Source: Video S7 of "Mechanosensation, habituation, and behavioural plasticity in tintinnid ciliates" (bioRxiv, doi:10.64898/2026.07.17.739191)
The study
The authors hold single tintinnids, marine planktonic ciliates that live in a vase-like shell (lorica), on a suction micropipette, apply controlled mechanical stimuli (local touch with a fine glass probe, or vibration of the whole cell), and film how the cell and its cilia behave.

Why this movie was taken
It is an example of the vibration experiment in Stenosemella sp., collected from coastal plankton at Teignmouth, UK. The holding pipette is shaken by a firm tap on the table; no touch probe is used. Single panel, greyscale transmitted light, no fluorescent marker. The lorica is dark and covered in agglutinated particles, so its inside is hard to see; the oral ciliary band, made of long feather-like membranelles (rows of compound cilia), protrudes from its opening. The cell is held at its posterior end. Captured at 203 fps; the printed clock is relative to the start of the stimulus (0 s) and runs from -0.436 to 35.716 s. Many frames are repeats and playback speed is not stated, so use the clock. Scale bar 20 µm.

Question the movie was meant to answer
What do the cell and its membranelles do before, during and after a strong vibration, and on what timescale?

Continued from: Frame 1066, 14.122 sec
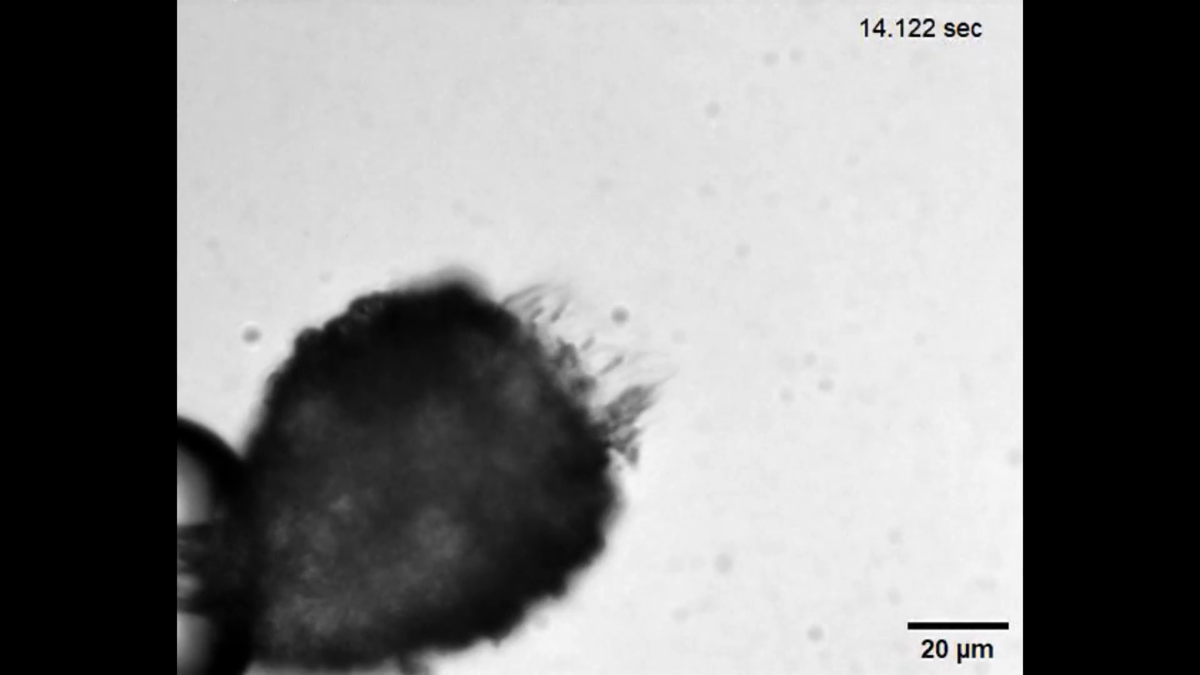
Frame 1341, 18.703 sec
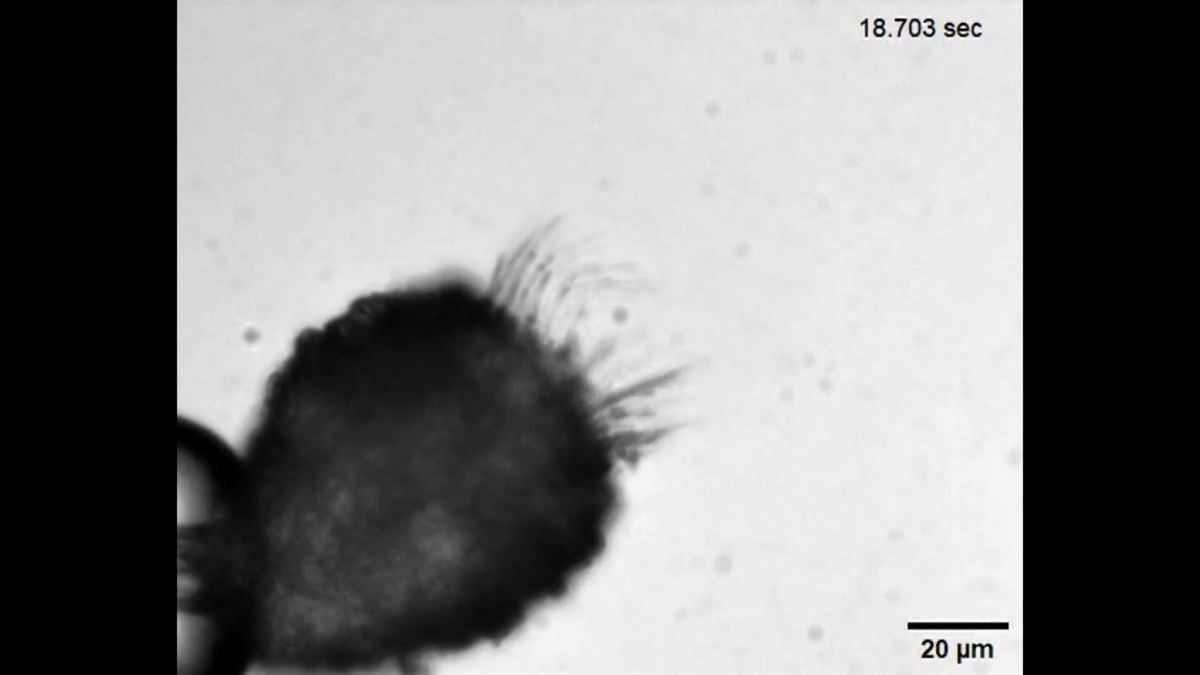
The cell is still re-extending, and its membranelles have sent their first bend wave across the oral band. From 14.1 to about 16.5 s the membranelles lengthen and fan almost without stirring. After a small local fold on one side at about 16.7 to 17.0 s, a fold starts there at about 17.35 s and passes from neighbour to neighbour to the opposite side by about 18.0 s, roughly 30 µm at 45 to 50 µm/s. Blades behind it stand up again while those ahead still project. By 18.703 s many membranelles are separate, gently curved blades reaching about 20 µm beyond the rim.

A travelling local fold is not what brief partial contraction of the cell would produce; that should draw in all sides together. The membranelles are therefore probably taking single strokes in sequence, a slow, solitary form of the metachronal wave, although contact between crowded blades could help pass the bend along. Falling ciliary calcium might be restoring motility while the contractile apparatus relaxes, but neither is measured here. The peristome still has not cleared the rim, so the membranelles have unfolded considerably before the cell body has regained its full extension.

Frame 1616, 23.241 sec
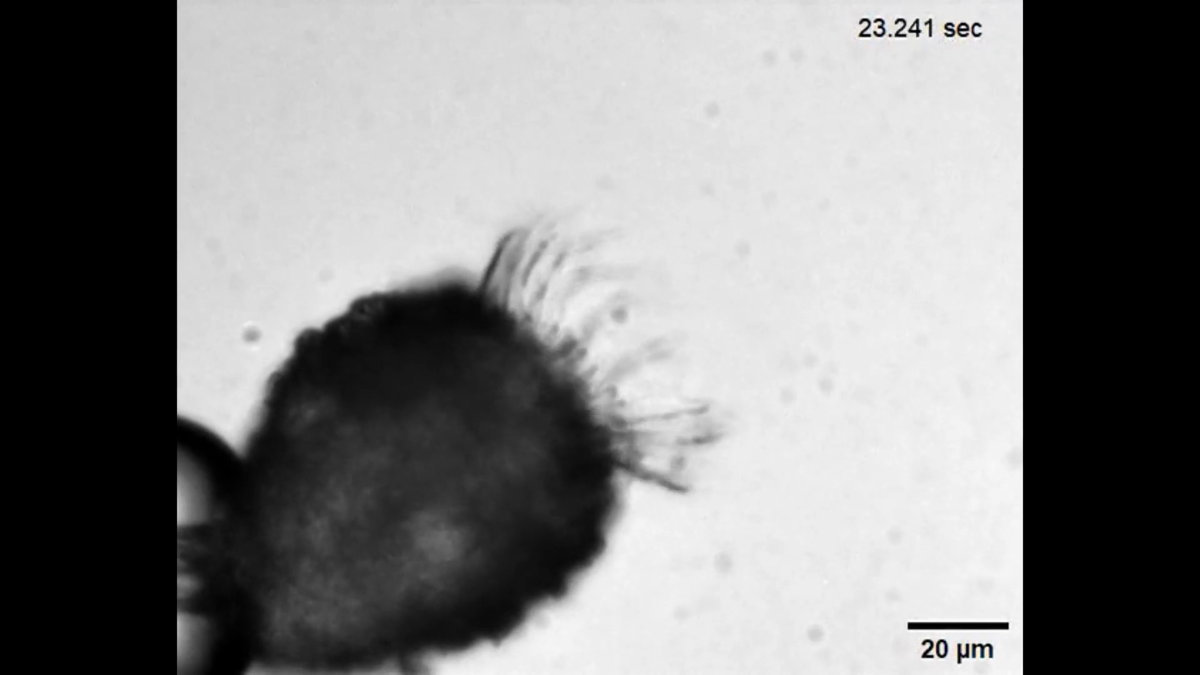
The membranelles keep sending slow bend waves across the oral band, one at a time, while the cell body is still mostly withdrawn. One wave crosses from about 18.7 to 19.3 s and another from about 21.6 to 22.75 s, both starting on the same side as the first, with more limited folding near 19.8 s. In the later wave the fold moves about 40 µm in 1.1 to 1.2 s, roughly 35 µm/s. Blades near the starting side are already re-erecting at 22.452 s, and those on the far side fold last, at about 22.7 s, then stand out again by 23.241 s. Between waves the blades mostly hold still and slowly spread.

This order shows that neighbouring membranelles are coupled before continuous beating returns, perhaps through hydrodynamic or steric contact, or through a signal passing along their bases. By 23.241 s the fan is wider, about 60 µm across its tips against roughly 50 µm at 18.703 s. The peristome still has not cleared the rim, so ciliary motility seems to recover before full body extension, perhaps because the two systems differ in calcium sensitivity.

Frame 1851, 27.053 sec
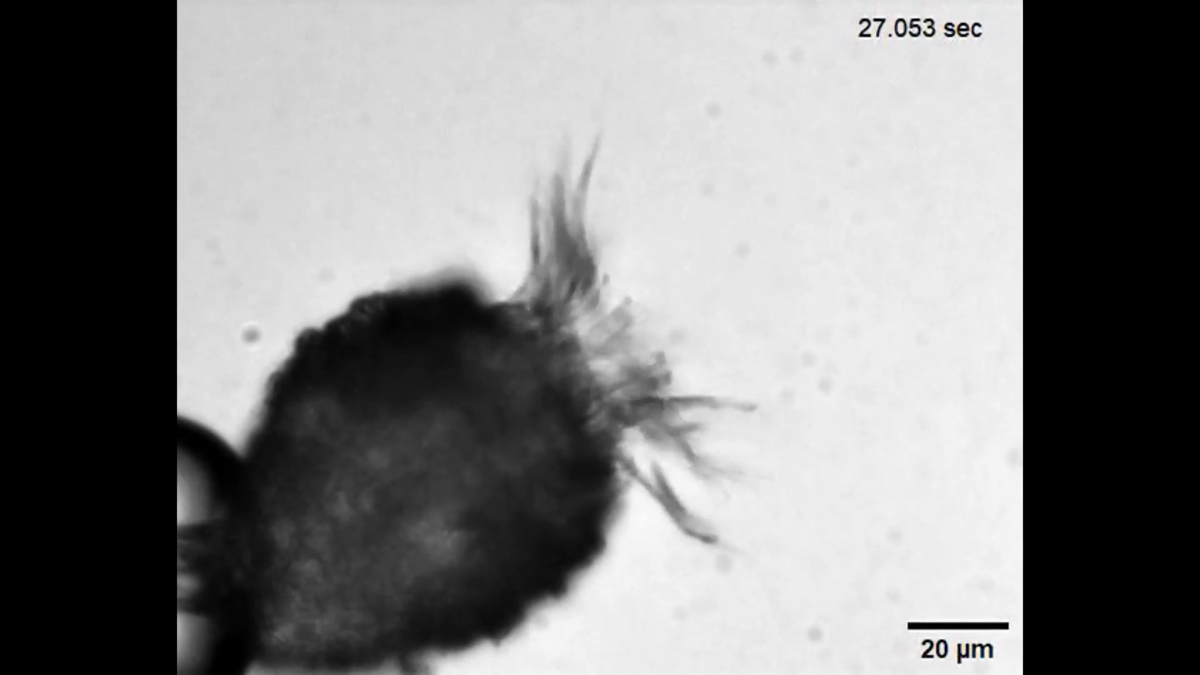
The ciliary band goes from slow opening, through ever closer strokes, to vigorous bending without clear pauses. From 23.241 to about 24.7 s the membranelles spread with little other motion into a smoothly graded fan. Brief strokes then interrupt the spreading: those on one side fold and re-erect within about 0.15 s at 24.8 s, and bend again at about 25.4 and 26.1 s. The tip span still grows from about 60 to 90 µm by 25.8 s. The interval between events has shortened from seconds to about 0.7 s, so beating returns by rising stroke rate, not by a single abrupt release.

From about 26.3 s another fold crosses the band and pauses become hard to find. The resting posture also changes: blades that leaned over the rim until 26.4 s swing forward, and by 27.053 s one side forms a forward-pointing bundle about 30 µm long while others bend sharply. Translucent material fills more of the opening, perhaps the peristome moving forward, so renewed whole-cell withdrawal is unlikely. Falling calcium or growing space could each raise the stroke rate. Samples about 65 ms apart cannot show the frequency of this faster beating.

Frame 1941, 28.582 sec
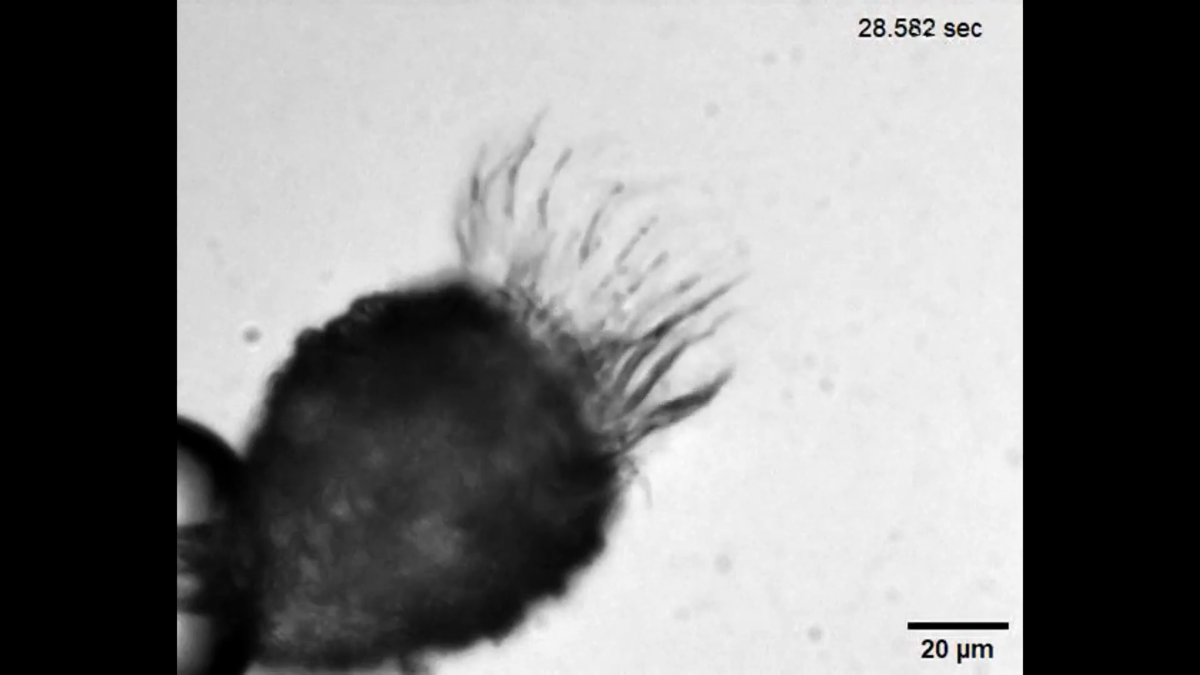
The membranelles are now beating repeatedly, which supports the earlier reading that vigorous motility restarted at about 26.5 s. On one side of the oral band they bend inward across the opening at 27.342, 27.861 and 28.322 s, and stand or curl up and outward at 27.592, 28.136 and 28.582 s. Neighbours across the band are meanwhile straight, curved or hooked at the tip, so the motion is coordinated locally and is not a whole-cell contraction. By 28.582 s the blades form a graded fan reaching about 30 to 35 µm beyond the rim, as expected of metachronal beating. The apparent half-second cycle may be a sampling artefact, so beat frequency remains unknown.

The membranelle bases still lie near the rim, and few blades curl back toward the lorica as they did before the tap. Ciliary activity has therefore recovered ahead of body extension. The rim may be restricting the stroke, while slow relaxation of the contractile apparatus probably limits further emergence.

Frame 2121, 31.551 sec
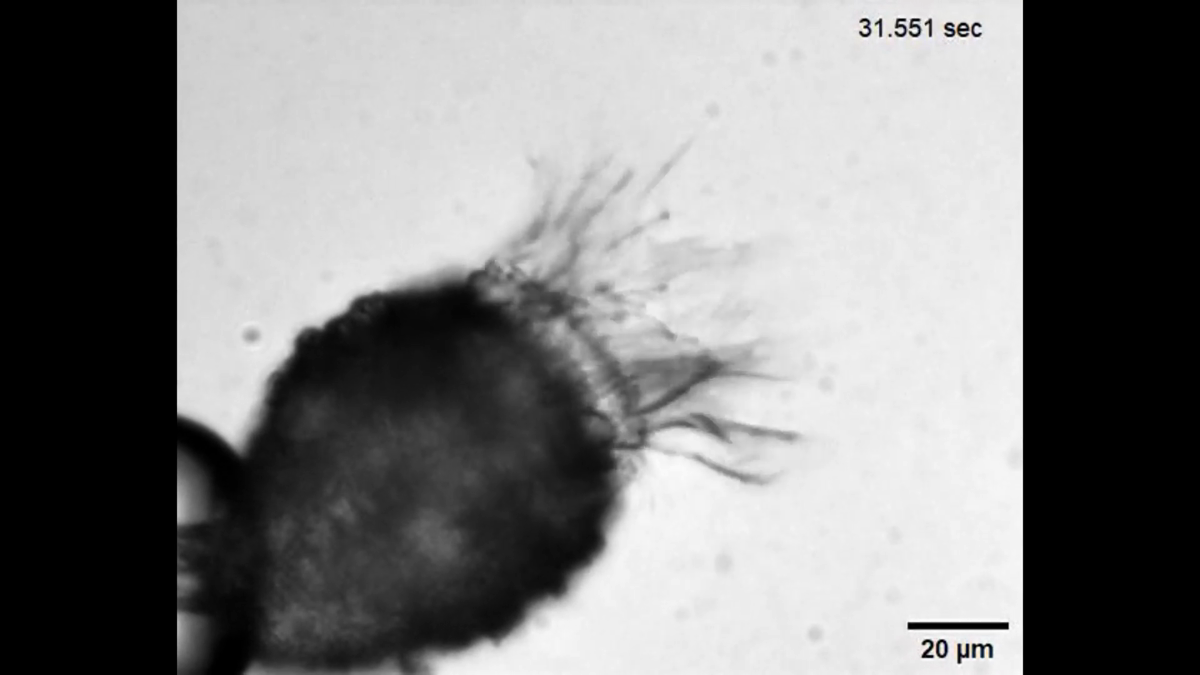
The cell body is now following its cilia out: the peristome clears the lorica rim while the membranelles keep beating. On the best-resolved part of the band, the row of membranelle bases stands about 5 µm beyond the rim at 28.7 s and almost 9 µm beyond it by 31.5 s, a steady advance of about 1.2 µm/s. A pale strip of cell opens behind the bases and persists from about 29.6 s. Because the lorica stays still and the bases advance through every blade posture, this is body extension, not a beat phase.

The wider clearance probably frees the stroke. Blades on one side alternate between forward bundles and outward sweeps that lean past the rim, while some opposite them hook outward, closer to the pre-tap pattern; sampling still hides the beat frequency. Slow relaxation of the contractile apparatus probably permits the advance, and thrust from the beating band may help pull the cell forward. The bases still stand less than half as far out as before the tap, when they lay about 22 µm beyond the rim, so recovery is incomplete.

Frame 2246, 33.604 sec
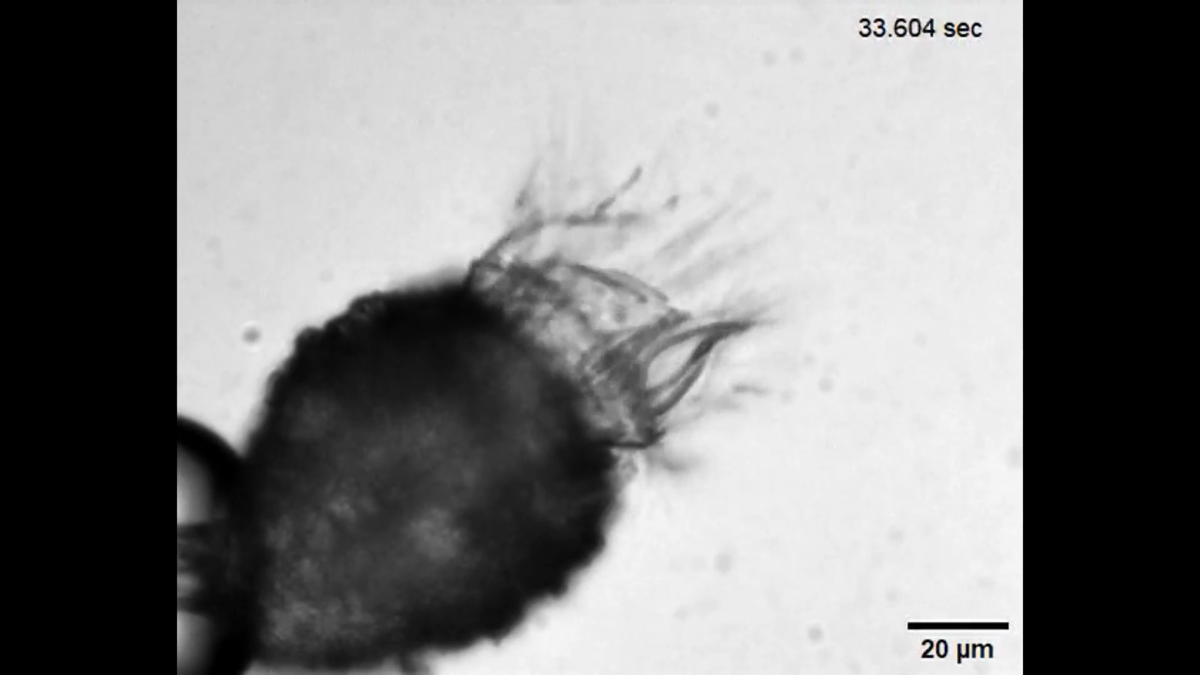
The cell is still extending steadily while its oral band beats over a wider arc. The row of membranelle bases advances through every change of blade posture, from about 9 to almost 11 µm beyond the rim in 2 s, so the body moves at about 1 µm/s, only slightly slower than in the preceding interval. A tilting peristome could contribute, but the bases advance on both halves of the band. Such a constant creep would fit slow relaxation of the contractile apparatus, or a weak steady thrust against viscous resistance.

The membranelles recover range as the body advances. On one side, blades swing up and back past the rim at 32.943 s, stand upright and blurred at 33.276 s, then arch forward over the opening by 33.604 s. Opposite them, outward-curling blades at 31.875 s become an inward-bowed bundle by 33.604 s. This supports the idea that clearing the rim frees the stroke. Ciliary activity now resembles the pre-tap state, though its frequency remains unresolved.

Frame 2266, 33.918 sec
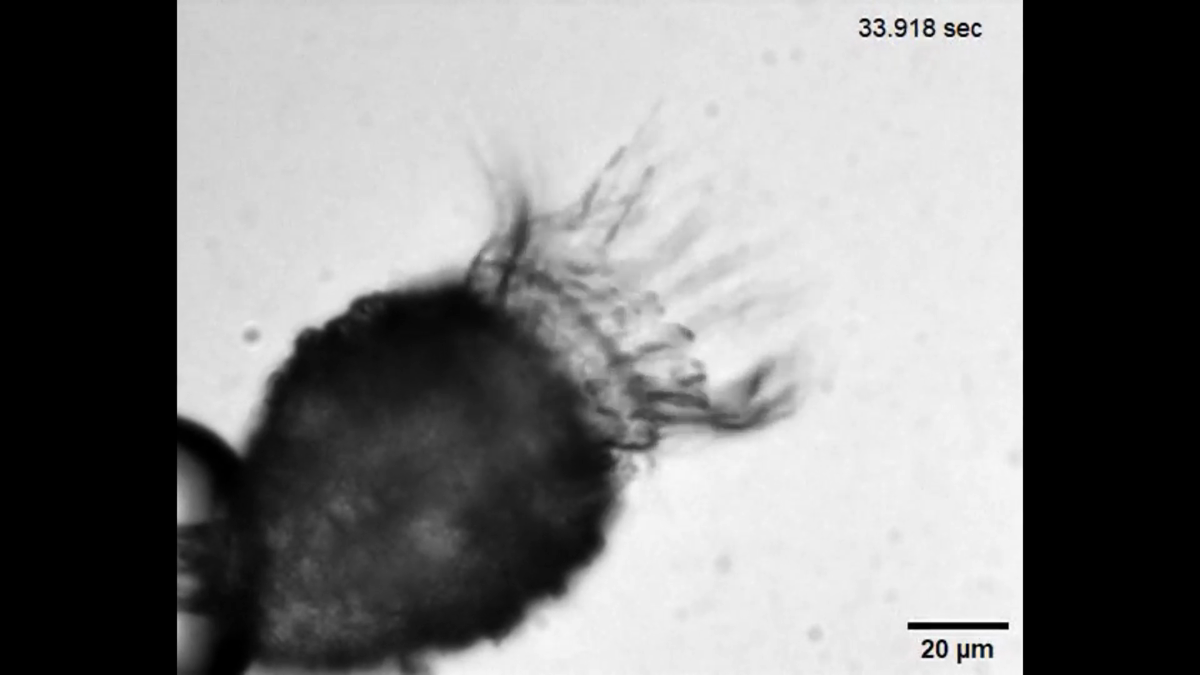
The membranelles are now cycling quickly, and for the first time since the tap a posture nearly repeats at short intervals. On one side of the oral band, the inward-bowed bundle of 33.604 s opens outward by 33.673 s, with one blurred blade leaning back past the rim. It has re-formed almost exactly by 33.732 s, then opens and fans again by 33.800 s. The repeat shows cyclic beating, but not its rate: another, unstimulated *Stenosemella* in the same study beats near 31 Hz, so about four strokes could pass unseen in those 0.13 s. The recurrences of 0.1 to 0.3 s before the tap, and the half-second cycle suspected at 28.582 s, may likewise be sampling effects.

The opposite side does not repeat in step: its blades arch forward at 33.604 s but stand upright at 33.732 s, so phase relations around the band probably drift. The cell body should advance only about 0.3 µm in this interval at its recent rate of about 1 µm/s, too little to detect.

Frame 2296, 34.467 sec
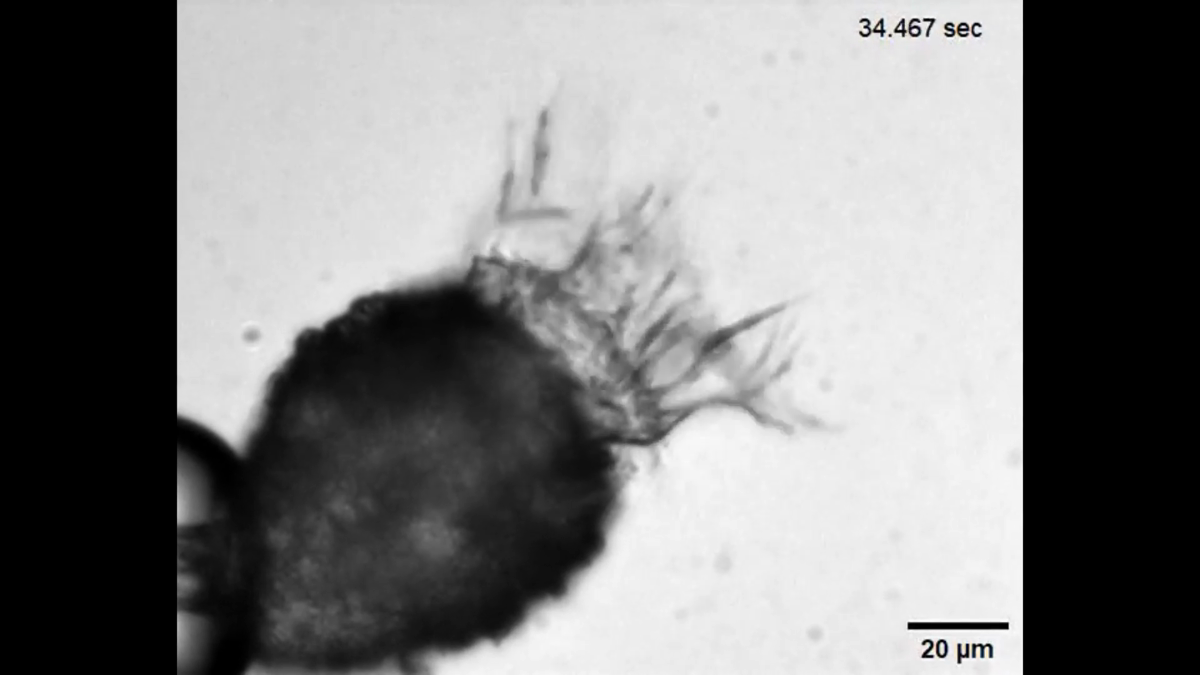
The cell keeps its oral band beating while the body edges outward, too slowly to see from one posture to the next: at about 1 µm/s the half-second gain is close to the limit of detection. The membranelles on one side of the band go from upright at 33.918 s to arched forward over the opening at 34.070 and 34.124 s. They are upright again at 34.197 s, lean forward at 34.276 s and stand up by 34.329 s. These changes show vigorous cyclic motion, but each gap of 50 to 80 ms could hide one or more complete strokes if the cell beats near the 31 Hz of an unstimulated *Stenosemella*, so the spacing of similar postures does not give a beat frequency.

Opposite them, tight bundles at 34.070 and 34.276 s recur while the first side differs, further evidence that the two sides are not in fixed step. By 34.467 s those blades splay widely, one curling outward, showing that the stroke has regained much of its sideways range. Full extension probably still waits on slow relaxation.

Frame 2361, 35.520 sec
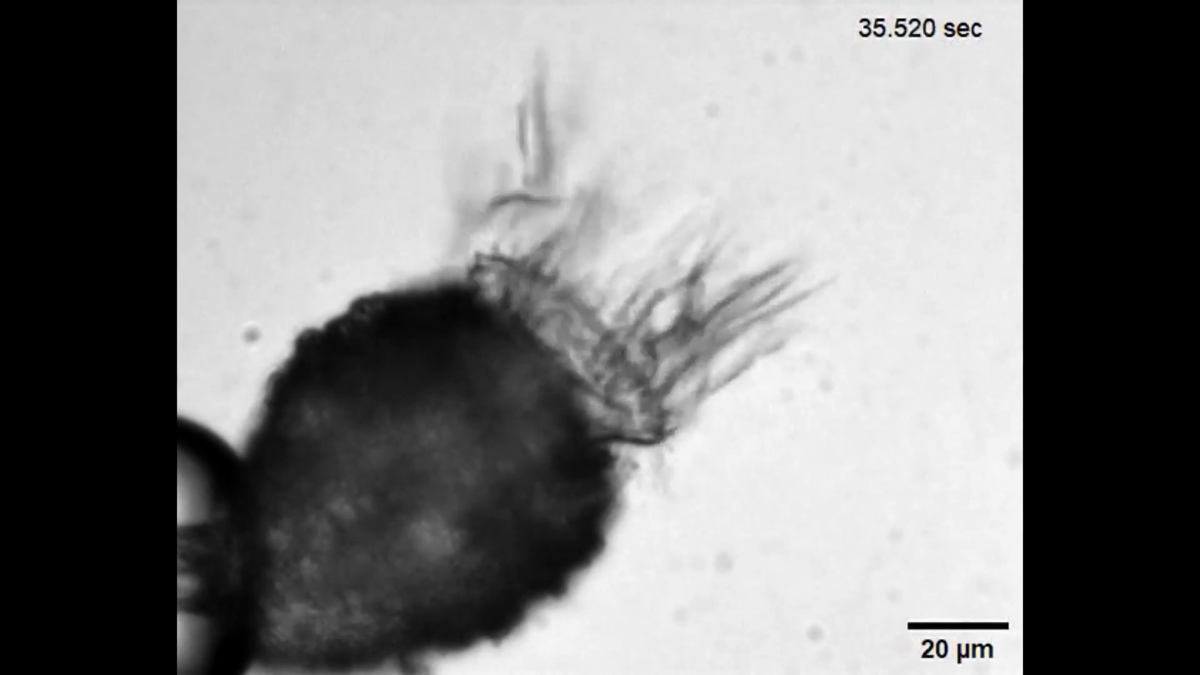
The cell goes on beating its oral band and is still slowly emerging: the row of membranelle bases moves about 1 µm farther from the rim, to about 12 to 12.5 µm. The membranelles on one side spread into a graded fan at 34.589 s, gather into a forward bundle at 34.795 s, lean outward and hook at 34.986 and 35.319 s, and bundle forward again by 35.520 s. Gaps of 0.12 to 0.21 s are far too long to follow single strokes.

On the opposite side, upright blades with one sharply bent look much alike at 34.467 and 35.520 s, while the first side goes from splayed to bundled. This again argues against a fixed phase between sides. A scalloped translucent sheet over the opening at 35.133 s is gone by 35.319 s, so it is probably blades folded inward, not body advance.

Motility therefore looks nearly restored about 35 s after an escape completed in under 0.1 s. Body position is not, but the continuing advance suggests slow relaxation of the contractile apparatus, and argues against a sustained partial contraction holding the cell at a fixed shorter reach.

